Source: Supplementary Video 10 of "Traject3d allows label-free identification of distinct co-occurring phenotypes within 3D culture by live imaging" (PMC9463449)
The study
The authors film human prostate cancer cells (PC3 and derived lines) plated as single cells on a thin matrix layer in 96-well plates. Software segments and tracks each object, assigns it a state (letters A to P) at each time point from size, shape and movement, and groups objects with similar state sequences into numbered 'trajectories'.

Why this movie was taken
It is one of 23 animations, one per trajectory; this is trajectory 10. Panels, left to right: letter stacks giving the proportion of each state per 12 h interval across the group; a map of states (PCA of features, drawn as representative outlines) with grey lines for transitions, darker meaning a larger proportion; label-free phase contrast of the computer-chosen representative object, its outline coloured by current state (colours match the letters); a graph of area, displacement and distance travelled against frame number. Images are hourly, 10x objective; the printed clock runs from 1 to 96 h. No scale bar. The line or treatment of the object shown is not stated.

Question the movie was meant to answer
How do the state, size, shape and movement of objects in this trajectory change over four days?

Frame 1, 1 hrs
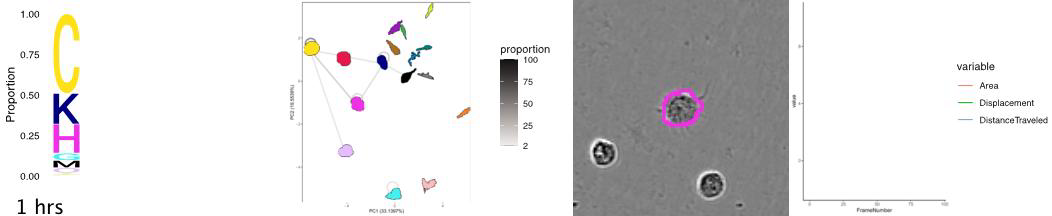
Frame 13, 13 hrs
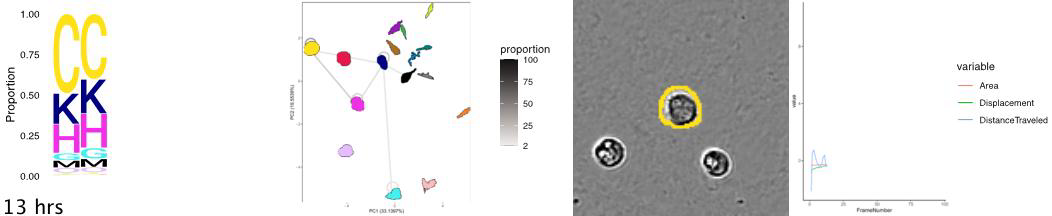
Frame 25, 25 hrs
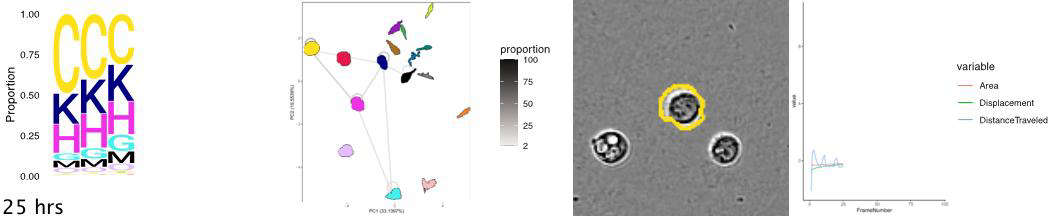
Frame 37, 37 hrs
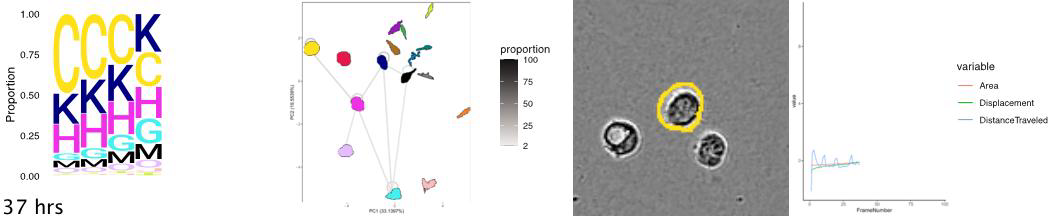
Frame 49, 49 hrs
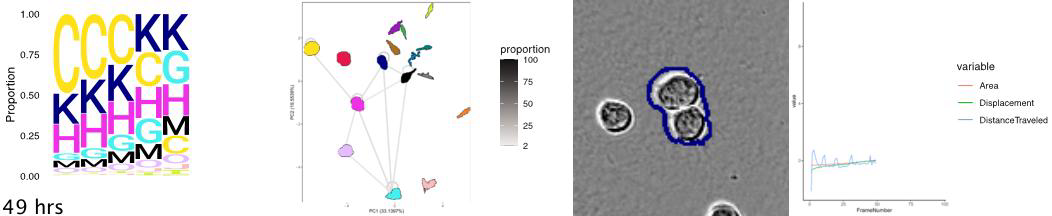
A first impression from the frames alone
Rounded cells without visible protrusions steadily converge before they merge. Seen: judged by eye on the contact sheets, the centre-to-centre gap from the object to the lower neighbour shrinks by about a third between 1 and 36 h. The gap to the other neighbour shrinks by roughly 40% by 60 h. Both approaches are gradual and from different sides, and the cells stay round with no lasting process toward the partner. The crop follows the object, but the gaps are relative, so recentring does not create them. The notes describe the mergers but not this approach. Inference: the bodies may pull on a shared matrix layer and draw each other in, follow a short-range chemical cue, or sink into a common dip in the matrix. A random walk in which only mergers are noticed is the main alternative. If real, aggregation would be a mechanical interaction rather than chance collision.

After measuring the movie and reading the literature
Two roaming neighbours reach a stay-put cancer cell
In this film two small cancer-cell bodies really do get closer to a nearly stationary third one before touching it, but in fits and starts and helped by growth, and only 1 of 4 other pairs that could be measured in the paper's films drew clearly closer, so whether the bodies attract each other is untested.

What cannot be tested comes first. Attraction needs headings of many pairs, including those that never merge, and beads or contractility inhibitors; cropped representative movies offer neither.

What is seen is real in outline. Two of two initially separate neighbours approach the central body and touch it. Two specks with constant spacing supply a lab frame, so drift and recentring do not explain it. The lower neighbour's centre distance falls from 81.7 to 54.7 px by 36 h; the left one's from 90.4 to 67.6 px by 38 h, and to 56.4 px at 60 h, though by then the central outline is a merged pair. One px is about 1 micron.

'Steadily converge' is wrong in detail. The central body stays within about 6 by 9 px. The lower neighbour approaches for 12 h, drifts sideways, swings back, retreats slightly and touches at 38-39 h, when it is bilobed. The left one moves inward mainly at 19-36 h, hovers at 64-69 px through 44-54 h, then closes. The central cell carries thin spikes at 1-4 h. Growth supplies 28-29% of each edge closure by 38 h. I see no thread between bodies at raised contrast.

Does partner position matter? Random headings do as well or better with probability 0.012 (left) and 0.10 (lower), but these are post hoc figures from a movie noticed for its mergers. Outside this movie, 1 of 4 measurable object-neighbour pairs approaches by more than 15%: in Video 7 the object and its upper-left neighbour close by 19% before contact, the object itself moving and elongating. Its other two measurable neighbours stay level or move apart. In Video 14 growth closes nearly the whole gap. Videos 9 and 19 also end in contact, unmeasured. The approach in Video 7 and these contacts count against pure chance; the other three pairs count against a general pull.

I favour intermittent motility plus growth beside a stationary body (about 60%). Matrix traction, a chemical cue and unseen processes remain possible and untested. This applies to the few bodies counted, not to PC3 cells in general; the line and treatment shown are not stated.

The paper prints this object in Supplementary Fig. 11A and states that objects move, collide, merge and split. The nearest study I opened, on melanoma cells in Matrigel, reports directed migration followed by coalescence, with visible processes; a related one covers breast lines, and actomyosin-dependent directional migration is known for smooth muscle cells. Little is left as new.

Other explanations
1. Traction-mediated attraction through the matrix (about 16%). For: inward move of the left body at 19-36 h; one approach in Video 7; known in smooth muscle cells on Matrigel with collagen. Against: no visible displacement of the object towards either neighbour (an anchored or heavier body could stay put, so this only disfavours a symmetric pull); Video 14 pair does not converge; speck spacing constant (weak: the specks may be on the plate). Bead and myosin/ROCK tests were not possible.
2. Short-range chemical cue or haptotaxis (about 12%). For: one-sided movement to a larger stationary body. Against: sideways excursions and stalls. Not testable here.
3. Fine processes below resolution (about 6%). For: spikes on the object at 1-4 h; processes mediate coalescence in other cancer lines in Matrigel. Against: none seen at 8-38 h at raised contrast.
4. Sinking into a common matrix dip (about 4%). Not testable without height; the stall at 64-69 px in 44-54 h does not favour a steady slope.
5. Crop, drift or display artefact (about 2%). Disfavoured by the two-speck frame.

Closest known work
Nearest: PMC5338862 (opened, passages): melanoma cells in 3D Matrigel; single cells migrate in a directed way to aggregates and coalesce, with centroid tracks. Same: separate bodies come together and merge. Differs: melanoma, 3D gel, visible protrusions, facilitator cells and contracting cables. Left as new here: only that no bridge is visible in two PC3-family approaches, an observation too small to stand alone.
PMC4366230 (opened, passages): breast tumour lines; clonal aggregates grow in place, then coalesce through facilitators and probes. Differs in mediator and timing.
PMC9424768 (opened, passages): airway smooth muscle cells on Matrigel with collagen migrate directionally, dependent on actomyosin. Differs: elongated contractile cells, inhibitors used.
PMC8077938 (opened, passages): model of elastic attraction plus random motion raising cell contacts on soft substrates.
PMC9463449 (source, opened, passages): same footage; reports collision, merging and splitting, no approach measure found.
PMC3554680 (not opened, abstract from search): PC3 cells migrate more efficiently as clusters than singly in 3D Matrigel.

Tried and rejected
Crop or stage drift: rejected by two specks of constant spacing. Shared jitter: 1 h steps of the two neighbours are not positively correlated (-0.21 x, -0.25 y). Visible bridge: none at 3x contrast. Growth alone: rejected here (centres approach 23 and 32 px by 38 h), sufficient for nearly all closure in Video 14. My own first summary of Video 7, that its upper-left neighbour only drifted 8 px and contact came by elongation alone, was incomplete: recomputed from a check, the centres also closed by 19% before contact. Matrix shrinkage from speck spacing: no change, but specks may not be in the gel. Not possible: non-merging pairs in raw data, beads, inhibitors, the clipped fourth body in the main movie, the clipped partner in Video 19; Video 9's pair was viewed but not measured.

